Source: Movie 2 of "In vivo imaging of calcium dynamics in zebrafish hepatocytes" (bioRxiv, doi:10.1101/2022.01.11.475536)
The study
The authors made a transgenic zebrafish line with a calcium sensor in the hepatocytes, so that liver calcium can be filmed non-invasively in living larvae at cellular resolution. They use it to examine the liver in several contexts, including growth, feeding, ethanol exposure and laser ablation of cells.

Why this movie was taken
It is the representative basic recording of the liver at 5 days post-fertilization (label 5dpf), without ethanol or laser injury. The larva, Tg(fabp10a:GCaMP6s), expresses GCaMP6s in hepatocytes (green, brighter when cytoplasmic calcium rises). According to the methods, larvae were immobilized with the neuromuscular blocker tubocurarine, mounted in low-melt agarose with the left side facing the lens, and the left liver lobe was imaged. Single panel; confocal Z-stacks (planes 6 µm apart, about 90 µm deep on average), analysed as maximum-intensity projections. 20 time points, 45 s apart; the printed clock (mm:ss) runs from 00:00 to 14:15. Scale bar 50 µm.

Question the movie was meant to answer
Does cytoplasmic calcium in the hepatocytes of a living 5 dpf larva change over about 15 minutes, and if so, how are any changes arranged in time and among cells?

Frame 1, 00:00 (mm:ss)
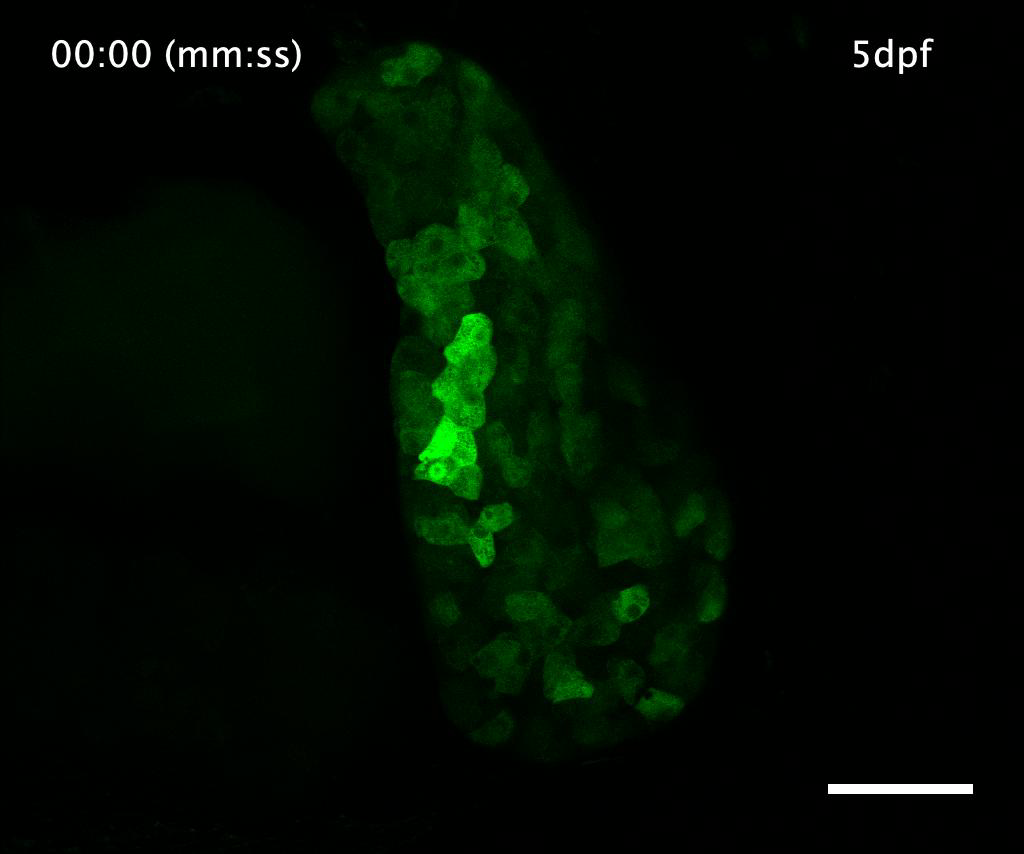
The left liver lobe of a living 5 dpf larva is a packed sheet of hepatocytes, which by this age secrete bile, handle nutrients from the yolk and gut, and make plasma proteins. From other work, hormones and ATP act on hepatocyte receptors to produce IP3, which opens channels in the endoplasmic reticulum. Calcium then floods the cytoplasm and is pumped back, often as repeated spikes that can spread through gap junctions or released ATP and that tune glucose output, bile secretion and mitochondrial metabolism. GCaMP6s reports that cytoplasmic calcium, and the recording asks whether it fluctuates in an uninjured, unstimulated liver, and whether neighbours act together.

At the start the hepatocytes differ widely. Most are dim, while a chain of touching cells along one margin of the lobe is by far the brightest, with moderately bright clusters above it and scattered single cells toward the broad end. Several cells have a dark round nucleus, fitting a mainly cytoplasmic sensor. The chain may be neighbours sharing a calcium rise, but one frame cannot separate high calcium from high sensor expression, or from position, since deeper cells look dimmer in the projection. Cells that brighten and fade later would reveal true calcium signals.

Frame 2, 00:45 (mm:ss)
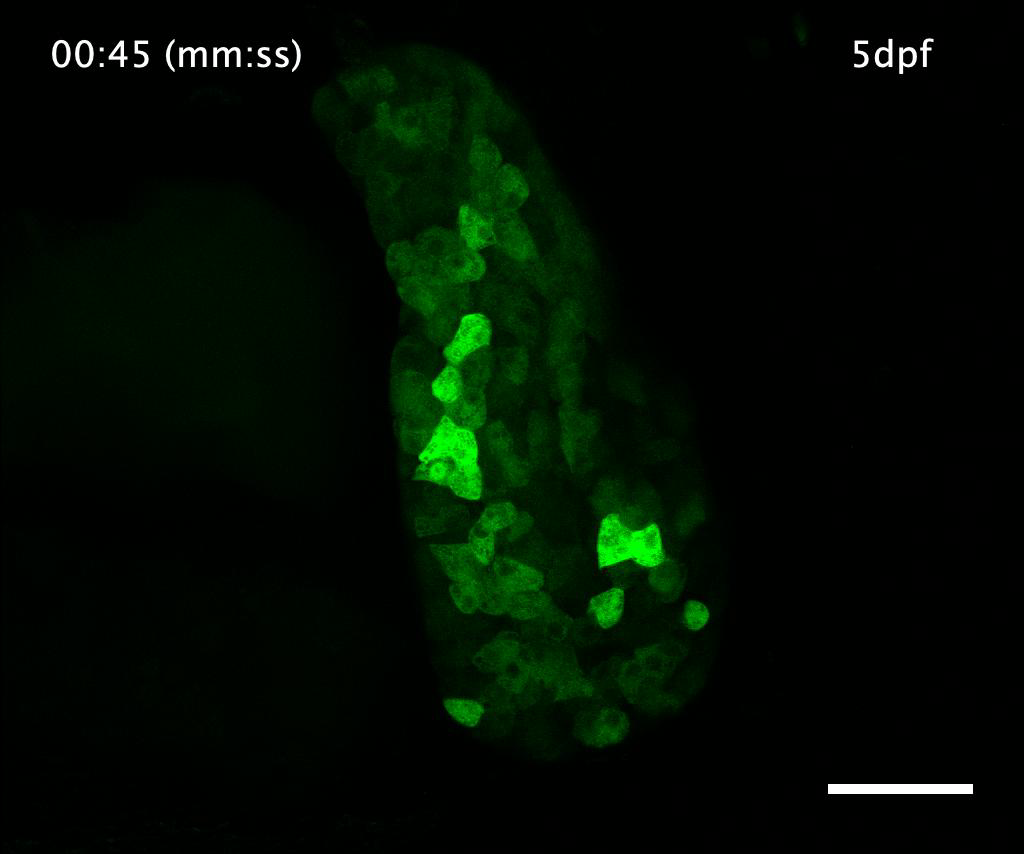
Individual hepatocytes are raising and lowering cytoplasmic calcium within 45 s, far too fast for a change in sensor expression, so at least part of the starting unevenness was real signalling. Two touching cells toward the broad end, dim before, are now among the brightest in the lobe while keeping their outline. They probably released calcium from the endoplasmic reticulum together, coupled by gap junctions or sharing a stimulus; the sampling is too coarse to show which fired first.

The bright chain has broken up: its middle cells have dimmed, as expected when pumps clear calcium, while cells directly touching them stay bright and one at its lower end has brightened. Coupling is therefore partial, with no lobe-wide wave. The cells that stayed bright could have sustained calcium, repeated spikes or high expression. Scattered single cells have also switched on or off, though at the broad end slight tissue movement may contribute.

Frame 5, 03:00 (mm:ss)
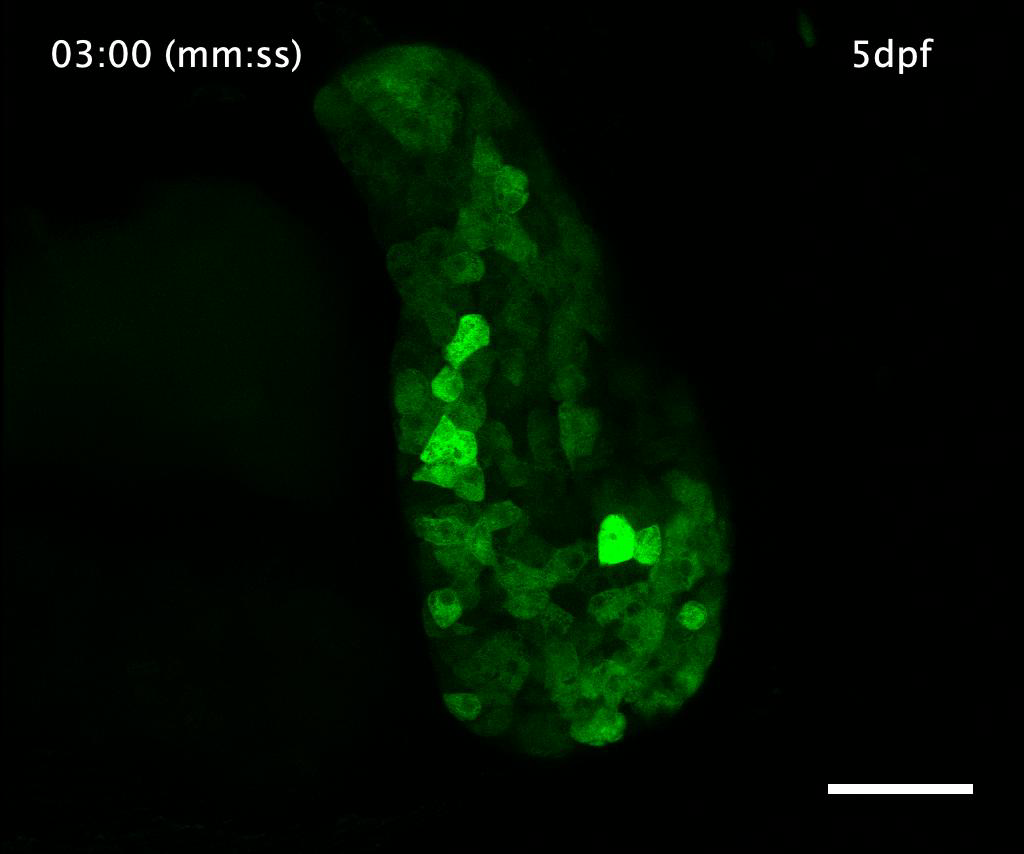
Hepatocyte calcium signalling has shifted from isolated cells to a regional response. Until 02:15 single cells or pairs flickered independently: one cell at the broad end's outer margin lit up at 01:30 and was dim again by 02:15, so a transient can end within about 90 s. Then, by 03:00, many touching cells along that margin and tip rose together, roughly tripling their signal, and a patch at the opposite, narrow tip more than doubled, while the middle and neck changed little.

Gap junctions or released ATP could recruit neighbours within each patch. Two distant patches rising in the same 45 s fit a common cue, perhaps blood-borne, or a fast wave: hormone-evoked waves in liver typically travel at 15-25 µm/s (PMC8662697) and could cross this lobe, about 240 µm long, between two frames. Neck cells kept their place and outlines, so a lobe-wide tissue shift does not explain the rise.

The pair that rose together diverged: one cell had dimmed by 01:30 and was recovering by 03:00, while its partner stayed intensely bright, suggesting sustained calcium or unresolved repeated spikes. The bright chain persists, though its lowest cell, which flared at 00:45, has stayed low since 01:30.

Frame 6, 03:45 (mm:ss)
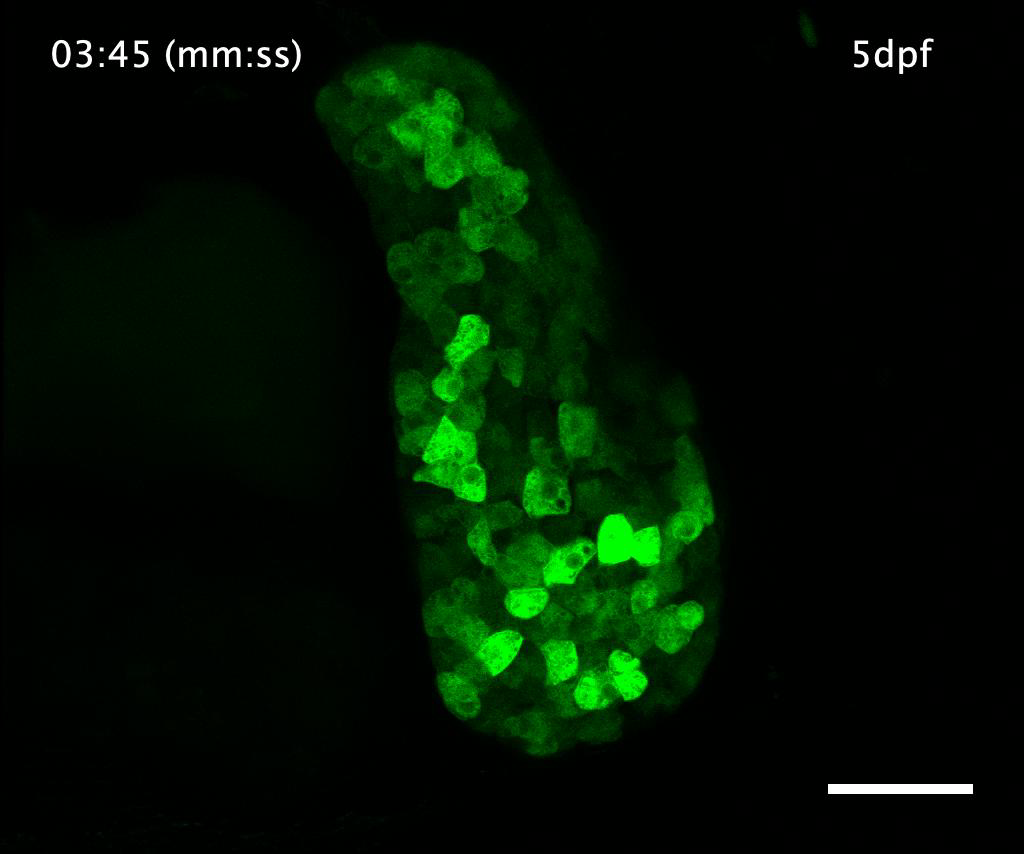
Hepatocytes across much of the lobe are now raising cytoplasmic calcium within the same 45 s, as a mosaic. About ten cells in the broad end and nearby middle have brightened strongly, along with a cluster near the narrow end, while many direct neighbours stay dim. These cells lie inward of the outer margin and tips that rose one frame earlier, so activity is spreading inward or inner cells answer a shared cue later. About 40% of the lobe brightens markedly at once, roughly twice what unsynchronised transients would give, so independent spikes coinciding by chance are unlikely. The scatter suggests cells differ in receptors, IP3 sensitivity or store filling; sampling every 45 s is too coarse to show whether touching cells fired in order.

The partner that had dimmed by 01:30 is fully bright again beside its persistently bright neighbour, and a lower cell of the chain has also recovered. Both probably refilled their stores and released calcium again, so single hepatocytes can signal repeatedly.

Along the broad end's outer margin the earlier response divides: cells near the tip are already fading while those beside the pair rise further, so cells in one patch end their responses separately. The pair and chain stayed in place, so movement cannot explain their changes.

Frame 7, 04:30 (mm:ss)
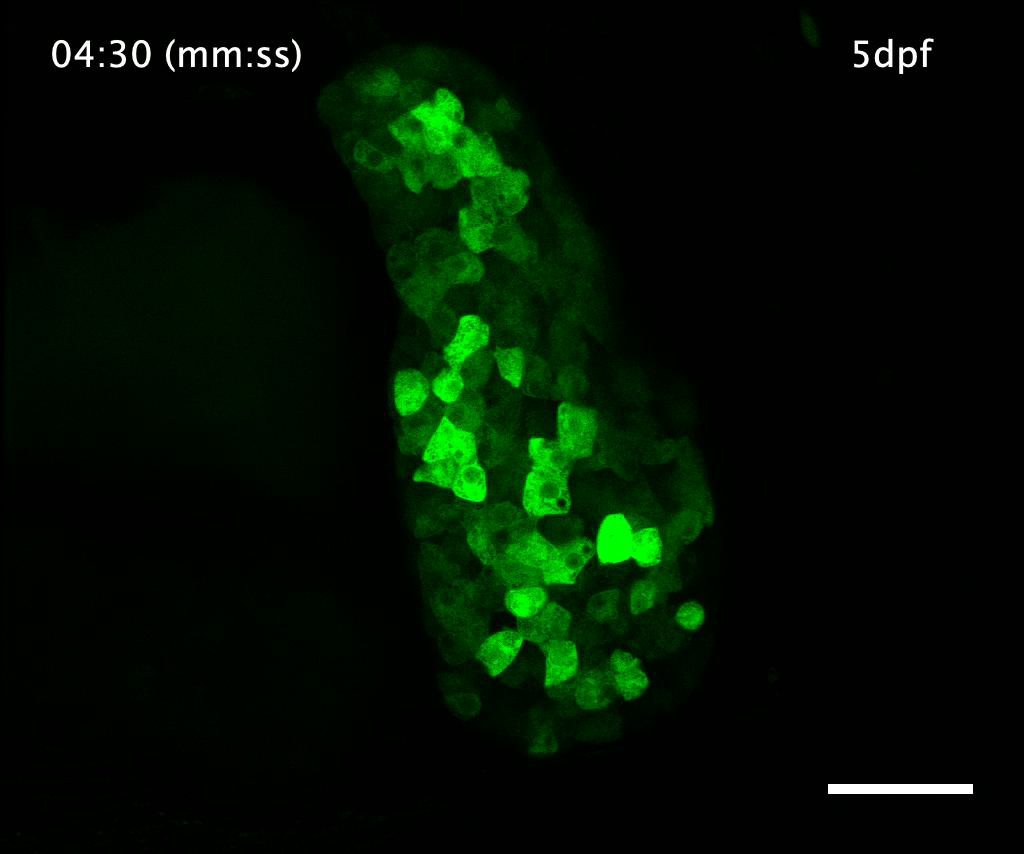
Hepatocyte calcium is subsiding in much of the broad end while other cells are being recruited in the middle of the lobe, so activity is redistributing rather than stopping. In the broad end, the tip cluster and a cell beside the bright pair have dimmed substantially, probably as pumps return calcium to the endoplasmic reticulum or export it. Other cells that rose at 03:45 remain bright, so if one cue triggered them, each cell sets its own response duration.

In the middle, a small cell touching an already active hepatocyte has lit up, and a third cell in that group has brightened modestly. A newly bright cell at the margin also touches a bright cell of the chain. Spread through gap junctions or local ATP could explain these, but another newly bright cell, further in, has only a dim direct neighbour. Local coupling and independent or cue-driven firing probably coexist.

At the narrow end, cells of the inner cluster rise further as the outermost tip fades, so activity there is also moving toward the middle. Both cells of the pair stay close to the display ceiling, so a small difference between them cannot be judged.

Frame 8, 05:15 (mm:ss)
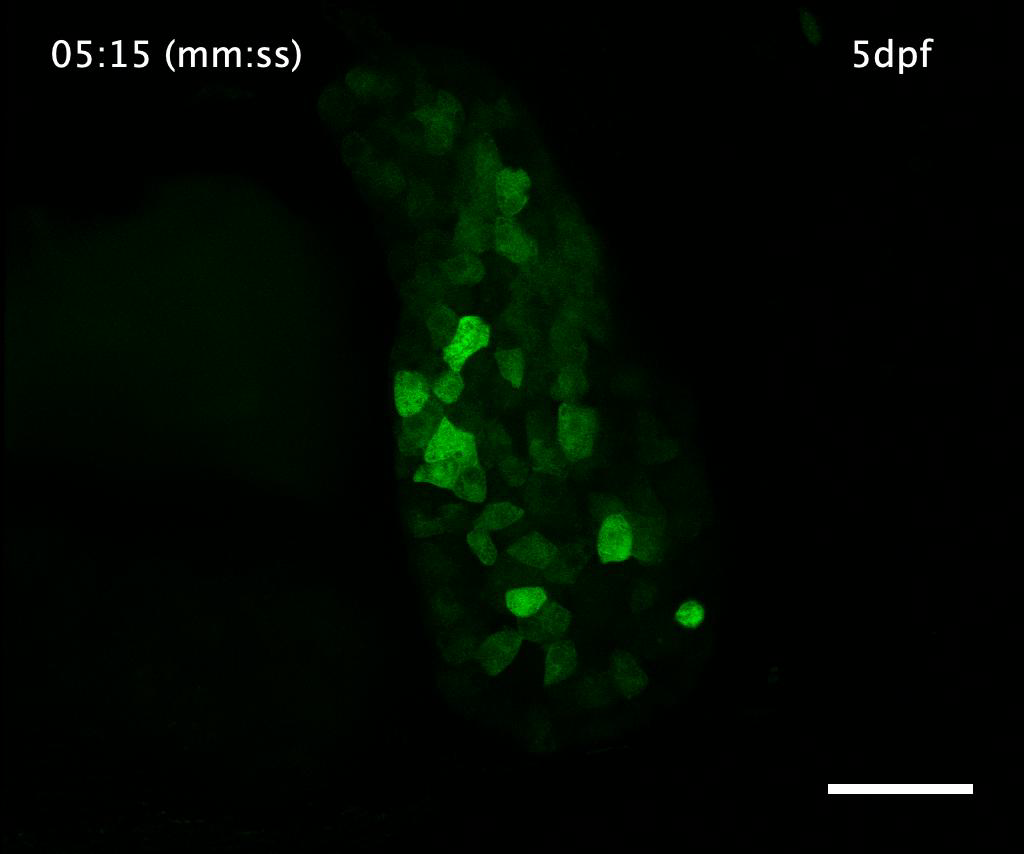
Hepatocytes across almost the whole lobe are lowering cytoplasmic calcium together. The decline that began in the broad end at 04:30 has reached the narrow-end cluster and the middle group, and about four-fifths of the lobe has dimmed markedly within 45 s. The faint tissue glow beside the liver is unchanged, which argues against a drop in illumination, and the neck's cells keep their outlines, so a depth shift is at most a minor part. A shared fall supports a common cue that has waned, leaving pumps to outpace release; cells that fired together could also simply be ending their responses together.

The decline is uneven. The small middle cell recruited at 04:30 has fallen by about 70%, nearly to its earlier level, while the elongated cell it touches has lost about half. The chain's uppermost cell loses only about a sixth, so slow clearance or high sensor expression may hold it bright. A small round cell at the broad end's outer margin has even brightened slightly. The pair's intense cell has finally fallen, so its long plateau reflected calcium and not expression alone, and its partner is nearly dark.

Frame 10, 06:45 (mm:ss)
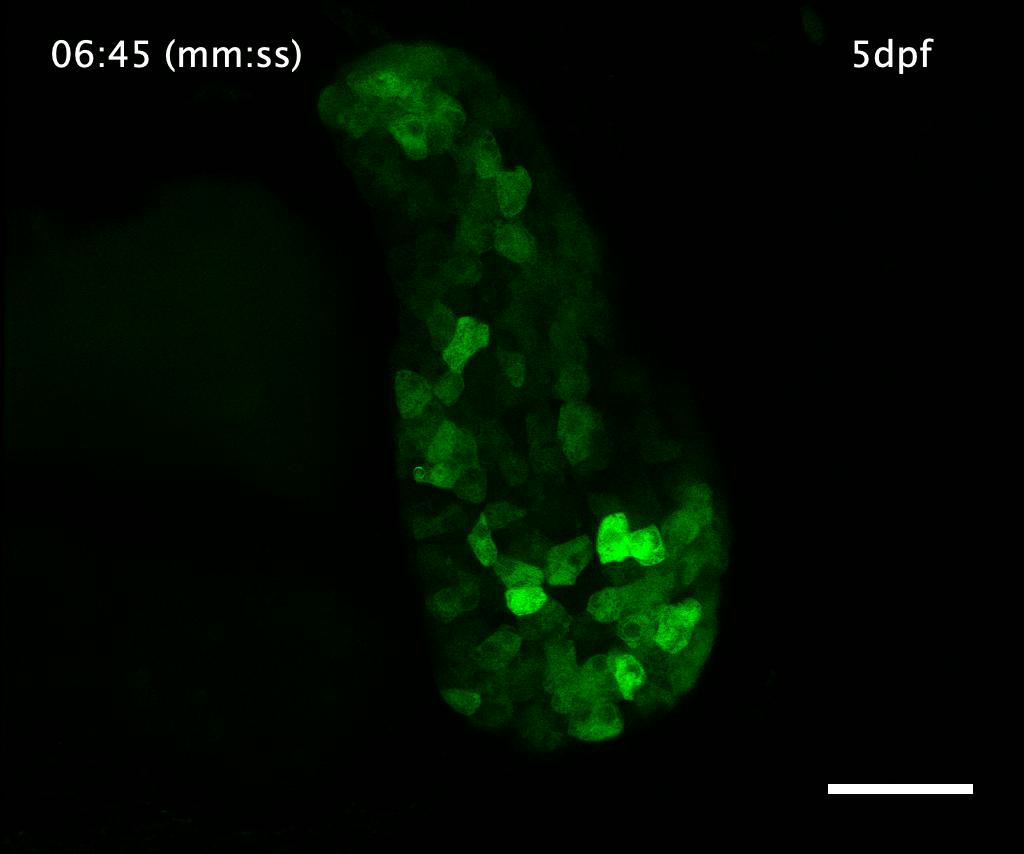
Hepatocytes at both ends of the lobe have launched a second regional calcium response. The general decline continued to 06:00; then, within 45 s, many touching cells along the broad end's outer margin and tip rose together, more than tripling their signal, and a cluster at the narrow end about doubled. Most of the middle stayed quiet and its chain cells were still dimming or low, so brighter illumination cannot explain the rise. It repeats the two-ended pattern of 03:00, reaching a similar level along the outer margin and recruiting more of the narrow end.

Two distant patches responding together again favour a shared cue, perhaps blood-borne, reaching more sensitive cells, with gap junctions or ATP probably recruiting neighbours within each patch. At this sampling, a fast wave between them is not excluded.

The bright pair has fired jointly again, the partner going from nearly dark to intense, so its calcium stores had evidently become releasable again. The bright cell nearer the lobe's centre has also recovered, with brighter cells adjoining it.

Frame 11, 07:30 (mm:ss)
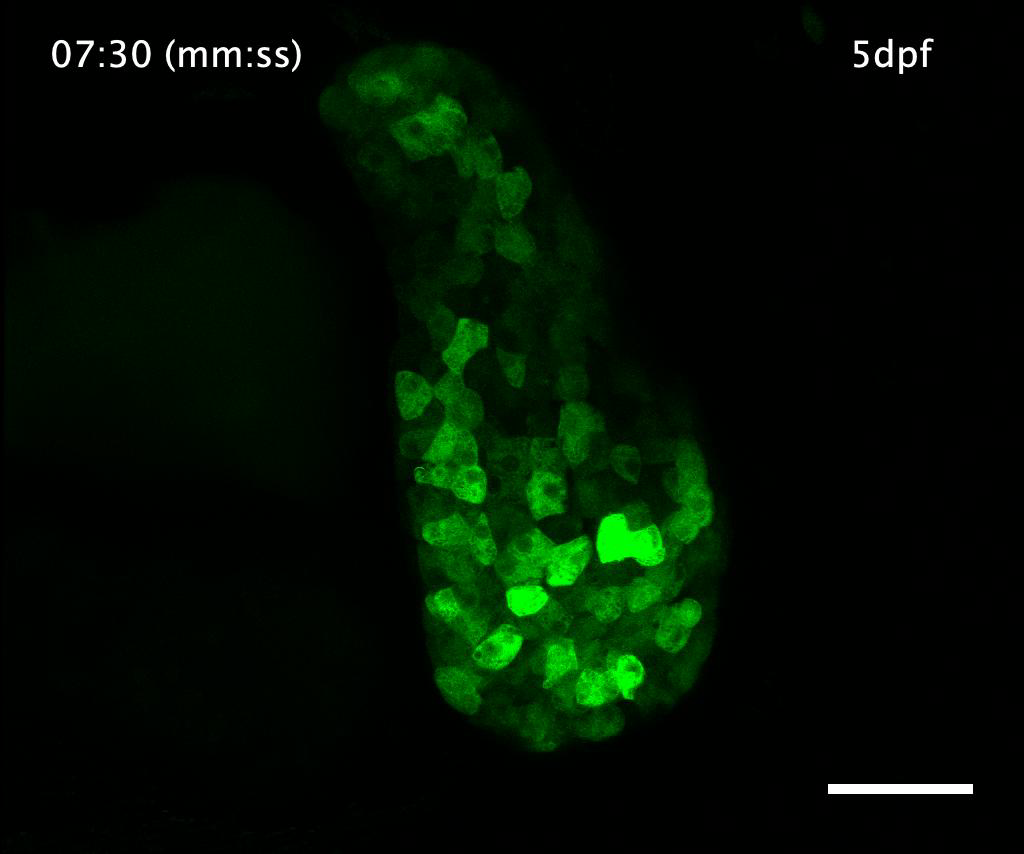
Hepatocyte calcium activity has spread from the outer margin and tips of the lobe into its interior. Cells across the inner broad end and up the margin bearing the original chain have brightened within 45 s, including an oval cell near the tip and a previously dim central cell whose nucleus now stands out. Meanwhile parts of the outer margin near the tip and the outermost narrow end have dimmed, as pumps probably outpace release there, but the outer margin beside the pair is still rising and the inner narrow-end cluster holds.

This repeats the 03:00 to 03:45 sequence, about 3 min 45 s later: outer margin and tips first, then an interior mosaic. The margin bearing the chain does not lead; it rises with the interior, so being at an edge is not enough to respond early. Hepatocytes responding one frame after the margin lie about 20 µm further inward. If activity is spreading, it moves near 0.5 µm/s, far slower than the 15-25 µm/s of hormone-evoked liver waves (PMC8662697), so staggered responses to a recurring cue, or slow diffusion of a messenger, fit better. Many neighbours still stay dim, and two cycles could be coincidence.

The pair remains intense, one member now saturating the display, so its further rise cannot be judged.

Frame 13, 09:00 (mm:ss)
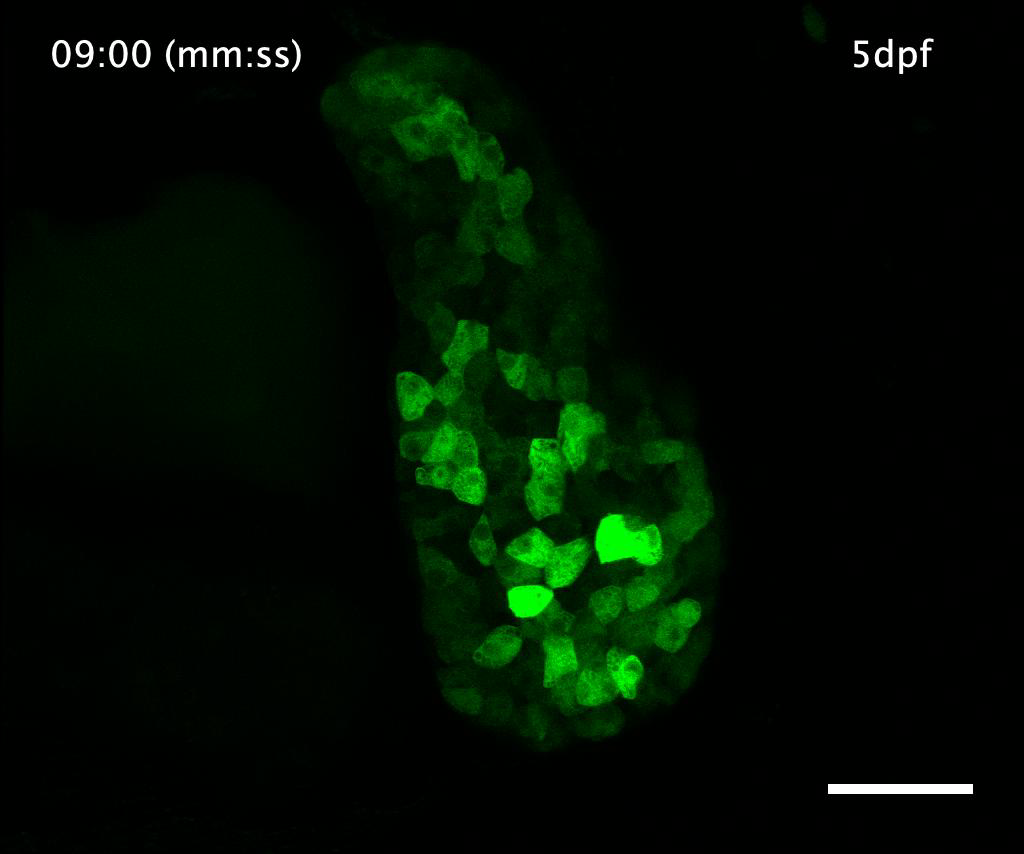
Hepatocytes in the middle of the lobe are sustaining and extending their calcium response while the broad end's edges subside: its original-chain side has lost more than half its signal since 07:30 and its outer margin about a third. Beside the central cell active at 07:30, its upper neighbour brightened by 08:15, and an elongated cell touching that one, already moderately active, rose further by 09:00. Nearby, a small tapered cell brightened first and its neighbour followed. This stepwise order fits slow spread through gap junctions or local ATP, though adjoining cells with different delays to one cue would look similar.

The oval cell near the tip shows a resolved transient, peaking at 08:15 and falling steeply within 45 s as clearance outpaced release. A nearby cell and the intense pair stay near display saturation, so response duration is set cell by cell.

My recurring-cue reading is weakened: an exact repeat predicted a lobe-wide decline by 09:00, yet the middle remains active and some narrow-end cells have brightened again.

